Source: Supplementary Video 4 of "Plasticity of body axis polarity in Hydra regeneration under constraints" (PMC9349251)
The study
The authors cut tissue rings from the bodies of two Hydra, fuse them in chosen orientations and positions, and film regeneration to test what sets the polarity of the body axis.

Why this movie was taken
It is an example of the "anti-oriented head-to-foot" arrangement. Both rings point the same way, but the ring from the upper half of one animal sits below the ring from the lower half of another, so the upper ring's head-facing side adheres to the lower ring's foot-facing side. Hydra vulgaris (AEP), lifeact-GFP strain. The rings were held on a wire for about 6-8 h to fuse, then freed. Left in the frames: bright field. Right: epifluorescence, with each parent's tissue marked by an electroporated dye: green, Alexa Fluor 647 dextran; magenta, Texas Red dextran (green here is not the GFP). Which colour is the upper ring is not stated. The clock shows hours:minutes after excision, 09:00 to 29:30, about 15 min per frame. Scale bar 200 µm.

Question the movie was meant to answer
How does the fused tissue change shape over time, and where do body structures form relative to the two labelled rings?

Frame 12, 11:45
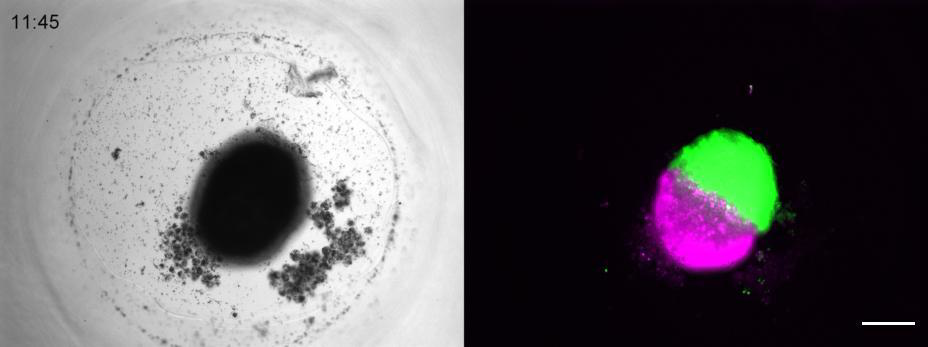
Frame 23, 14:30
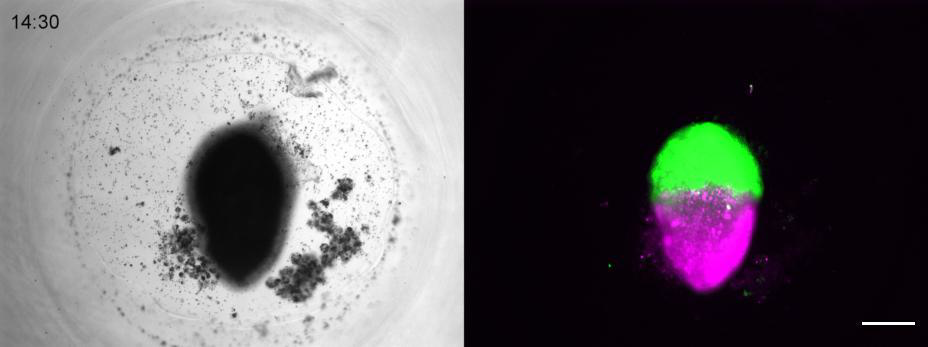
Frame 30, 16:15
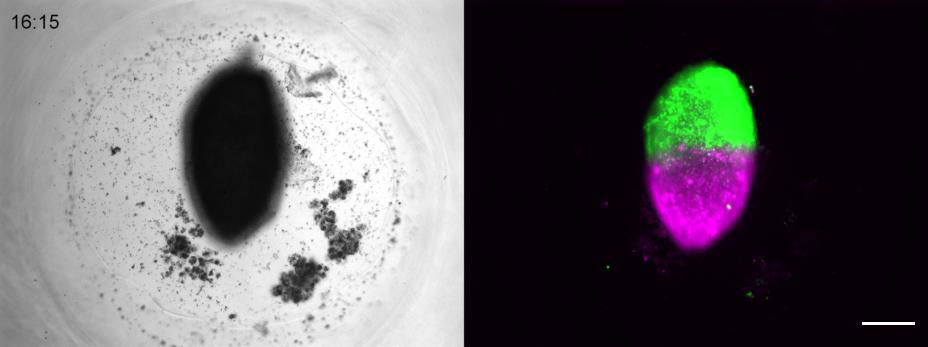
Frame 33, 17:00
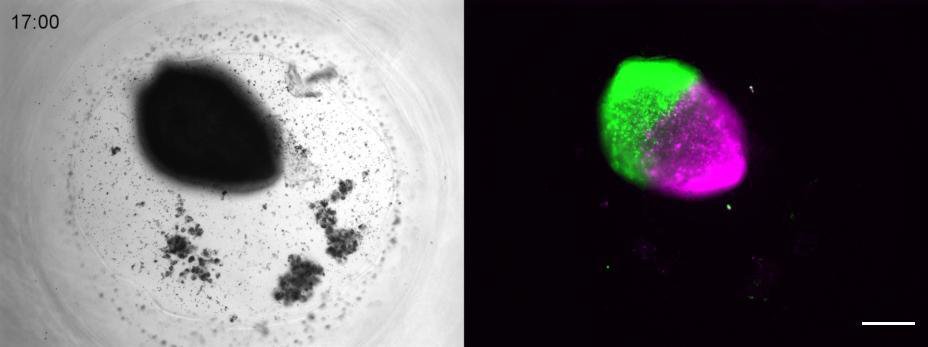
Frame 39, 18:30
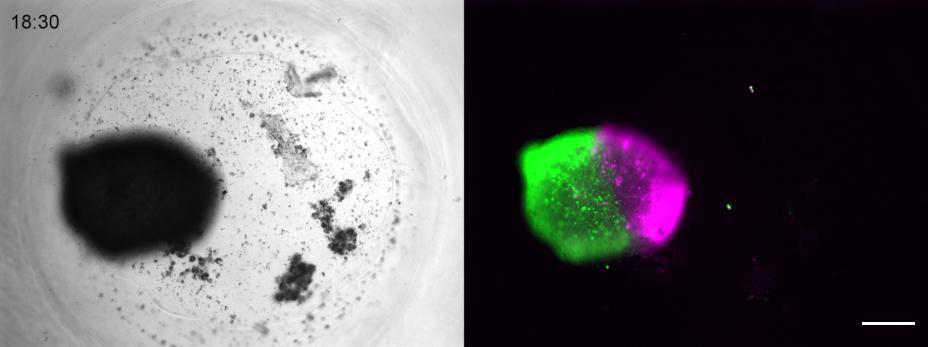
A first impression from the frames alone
The future head pole may be an early, repeated site of cell release, hours before any head structure. At 10:45 a blurred plume of material extends from the Alexa Fluor 647 pole, and the shed clump beside it is much larger by 11:15. Around 12:30-13:30 fuzzy undyed material lies where that pole points, close to where a film is later uncovered on the dish. A tuft rides on the same pole at 16:15-16:30 and seems to come off by 18:30. I see no comparable plume at the Texas Red pole after 09:00, although clumps lie beside both ends at the start. My inference is that this end closed last or kept rupturing, and that a mechanically weak, wound-signalling spot biased the reversed head to it. Wounding is known to activate Wnt signalling in Hydra.

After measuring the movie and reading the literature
Shed cells do not mark the future head
One end of this fused Hydra visibly shed a clump of cells once, seven to nine hours before it grew tentacles, but in the three sister grafts that can test the idea, future foot ends shed cells too, so visible shedding did not single out the head end.

The causal idea, that leaking at one end drew the head there, cannot be tested in these movies. The weaker idea, that visible cell release marks the future head end, came out against: future foot ends shed cells in three of three sister grafts able to test it.

The release itself is real. The graft stretches between 10:15 and 10:30, then shortens, and a blurred column of cells stands at the green pole at 10:45. By 11:15 it is a new clump, while older clumps have not moved. New dark material up to 19:00 is mostly on the green side (2027 px against 104 on the Texas Red side), but the Texas Red end sat by an old clump that could hide new cells. The volume fall of about 10% is close to measurement scatter. A pale tuft later rides on the green pole. I count one clear release, not several: later shrinkages leave no clump at that pole. The film is unassigned. Both poles already had clumps at 09:00, as the published figure also shows.

In Video 1 both outer ends shed and became feet, while the head grew in the middle. In Video 2 shedding lies mainly on the green and equatorial sides, and the head forms on magenta. In Video 5 both ends shed, with more counted at the headless end. Video 3 sheds no detected clump and makes a head. Video 6 makes two heads and cannot decide.

Some results lean the other way. In Video 5 the future head tip sheds in successive frames, and one foot-end count may be uncovered material. In Video 6 the detected release is at the end whose tentacles appear first. Debris also misses clean ruptures: Video 3 shrinks without shedding. A modest bias toward the head therefore remains possible.

My reading is routine swelling, contraction and tearing at sealed ends. The plume and clumps are seen; the hole and the cavity origin are inferred. The source Methods mention inflations and abrupt shrinkages, and Fig. S5 shows asters at both ends of a reversed graft.

A 2025 paper on tissue fragments already reports recurrent early ruptures at actin foci, biased to the future head, and proposes mechanical-Wnt feedback. What is left is whether this bias moves to the new head end in reversed grafts. One graft, sampled every 15 minutes from 09:00, cannot settle that.

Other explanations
1. First reader's reading: a weak, repeatedly rupturing end drew the head by wound signalling (about 8%). For: release precedes the head; generic wounds can induce Wnt organizers (PMC8049744, abstract only). Against: foot ends shed in 3 of 3 discriminating movies; the other pole here also had a clump at 09:00. Cause untested.
2. Readout, not cause: the pole already becoming the head stretches and ruptures more (about 25%). For: PMC11925399, ruptures biased to the future head from the first ruptures; the green bias here; the magenta tip in Video 5; the green end in Video 6. Against: Videos 1 and 2. A statistical bias could survive these few counterexamples; a reliable marker could not.
3. Settled debris nudged by the body (about 2% for the 10:45 event). Against: older clumps stay put while a new one arrives from above the dish floor. Still likely for many small or equatorial detections.
4. The tuft is stuck debris or mucus rather than fresh release: not excluded. The point at 18:15-19:00 is probably a tentacle bud.

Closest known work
PMC11925399 (opened; Development 2025): in regenerating tissue fragments, rupture holes form only at actin foci from the first ruptures, recur there and are biased to the future head (33 holes, 19 movies); visible debris expulsion is among its hole criteria; a mechanical-Wnt feedback is proposed. Same: early, recurrent rupture at the future head. Differs: fragments with inherited polarity, not fused anti-oriented rings. Left as new: only whether the bias moves to the new head end in a polarity-reversed graft, for which there is one graft here with one clear release.
PMC8872179 (opened by keyword): aster forms 8 ± 1 h after excision and marks the future mouth.
PMC8049744 (abstract only): wounds induce Wnt organizers.
PMC8664257 (abstract only): osmotic stretching promotes Wnt3.
PMC9349251 (source, opened by keyword).

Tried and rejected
Film as a fingerprint of green-pole leakage: slow build-up, wisps at the flank, control patch drifts too. The 13:30 shrinkage as a second green-pole release: no new clump there. Dye in the plume as proof of cavity origin: green and faint red specks are seen, but red counts are confounded by body glow. Volume drops as rupture counts: ellipsoid fits to tilted or bent bodies are unreliable. Detector limits: it finds the visible 10:45 plume, but misses the Video 6 clump at 15:00 (visible), lags the Video 1 clump (visible 08:45, scored 09:15), and is blind where old clumps lie. Later Video 1 debris (826 px at 21:30, about 140 degrees from the green pole) was not assigned to a site.

